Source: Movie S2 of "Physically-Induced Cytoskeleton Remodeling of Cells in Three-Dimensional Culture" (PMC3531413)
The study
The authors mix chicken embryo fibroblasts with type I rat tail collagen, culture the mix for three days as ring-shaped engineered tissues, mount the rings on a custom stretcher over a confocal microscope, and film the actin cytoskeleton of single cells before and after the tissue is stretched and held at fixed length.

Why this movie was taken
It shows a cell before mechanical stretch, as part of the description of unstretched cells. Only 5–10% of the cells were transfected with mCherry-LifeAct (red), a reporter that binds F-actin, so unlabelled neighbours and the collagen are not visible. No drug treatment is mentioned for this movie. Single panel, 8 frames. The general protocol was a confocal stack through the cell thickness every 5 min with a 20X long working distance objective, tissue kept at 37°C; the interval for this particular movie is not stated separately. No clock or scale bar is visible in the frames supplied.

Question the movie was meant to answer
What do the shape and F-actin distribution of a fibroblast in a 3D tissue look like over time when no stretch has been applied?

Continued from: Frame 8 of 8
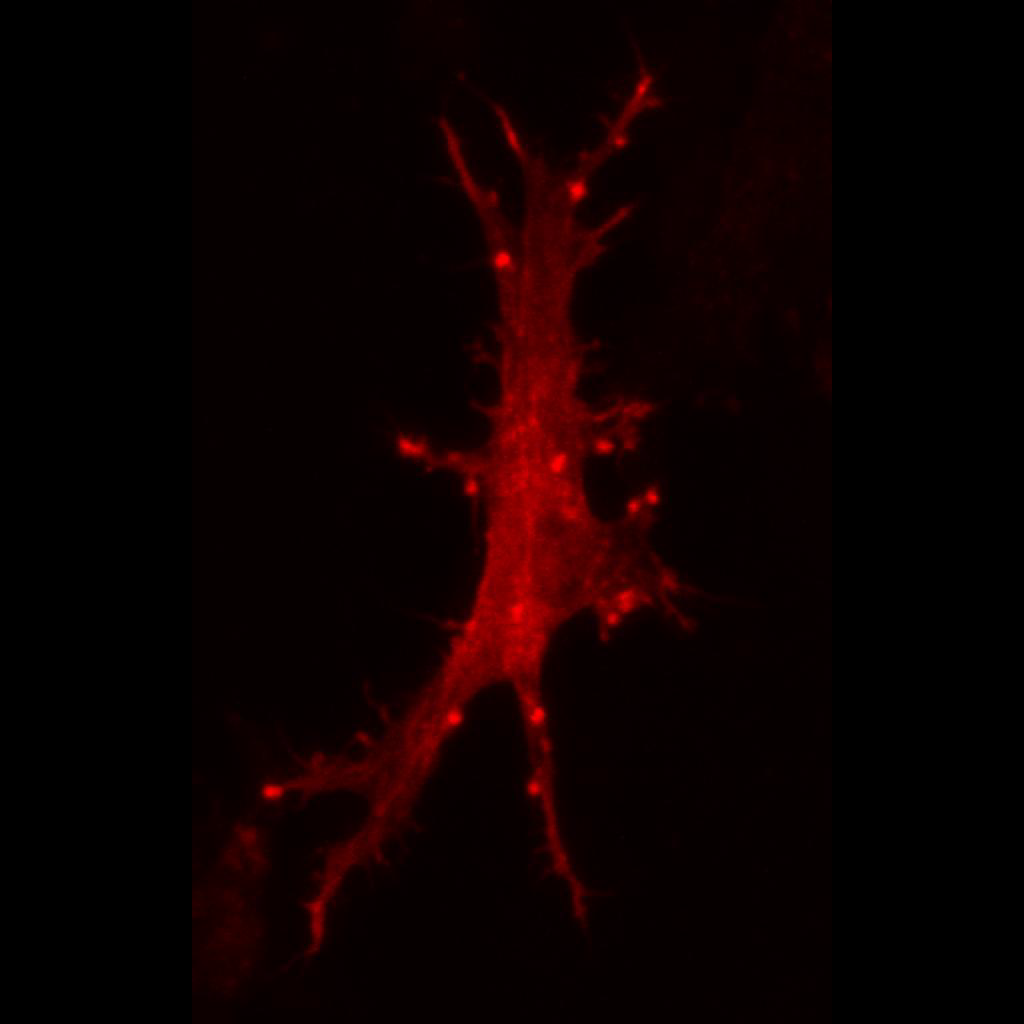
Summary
This chick fibroblast combines a durable axis with actin that is constantly rebuilt at its edges. Polymerisation pushes out processes, and adhesions and myosin II are known to couple them to collagen and tension it; LifeAct shows only the F-actin. The interval is unstated; at the protocol's 5 min, eight frames span about 35 min.

The spindle-shaped body, forked long processes and branched opposite end remain recognisable throughout. In frames 1–3 clumped F-actin rounds up into foci in the thick process and flank arms lengthen and branch. In frames 4–6 a claw-like protrusion beside the nucleus appears, collapses and condenses, while the opposite forked extension disperses its foci and later regains some. In frames 7–8 a thin web spreads on the nuclear flank, and the dim nuclear area lies mainly toward that side. Lengthwise streaks become better aligned toward the branched end, most clearly from frame 4 on; the root of the thick process is streaked from the start. The outline also changes: the thick process shortens by roughly 10–20%, one end branch by about 30% and another side branch near that end by about a third, while the thin process keeps its length.

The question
Unstretched, this fibroblast is elongated and branched, keeping its main axis for the whole movie. F-actin is concentrated in tips, short flank protrusions and scattered foci, over a weaker diffuse and punctate body signal. Fine axial streaks are visible, but thick stress fibres are not resolved. Protrusions change shape from frame to frame, but about three quarters of bright foci are found again at the same site one frame later, and a few last most of the movie.

The movie answers the question partly. Frames 1, 3, 5, 6 and 8 show the stable axis and shifting edges clearly, and frames 5–8 show the streaks best. It is one cell at 20X, without matrix or adhesion labels or a stated interval, so it cannot give typical rates or exclude finer fibres. It need not be typical: another cell of the study, filmed before stretch, shows clear stress fibres. LifeAct can itself alter stress-fibre dynamics in a dose-dependent way [PMC6397297].

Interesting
1. The side-branch tip beside the faint neighbour keeps a dense F-actin focus in all eight frames, but so do sites far from any tip: a body focus from frame 2, and foci at a flank-arm base and in the thin process from frame 3. Lasting foci need not be anchors; some could be actin stores or cortical assemblies. The thread from the side branch toward the neighbour fades after frame 4 while the tip focus stays. Persistence: fairly sure; meaning: low confidence. Test: label vinculin and N-cadherin, image collagen, then laser-cut the branch and look for recoil.

2. Axial streaks become clearer as the thick process and end branches shorten and the thin process does not. The cell may be assembling contractile bundles and releasing selected attachments, perhaps in response to mounting or illumination; focus change is an alternative for the streaks. Low to moderate confidence. Test: higher-resolution stacks with labelled myosin light chain, with and without blebbistatin, at varied light dose.

3. Foci in two end branches end up nearer the body, but probably for different reasons. In one, the inner site already held a focus in frame 6 and regained it in frame 8, which suggests repeated assembly in place. In the other, the root focus lies further inward from frame 6 to 8, as inward flow or shortening would give. Low confidence, as foci cannot be followed between frames. Test: image every few seconds with photoactivatable actin, then inhibit Arp2/3 or myosin II.

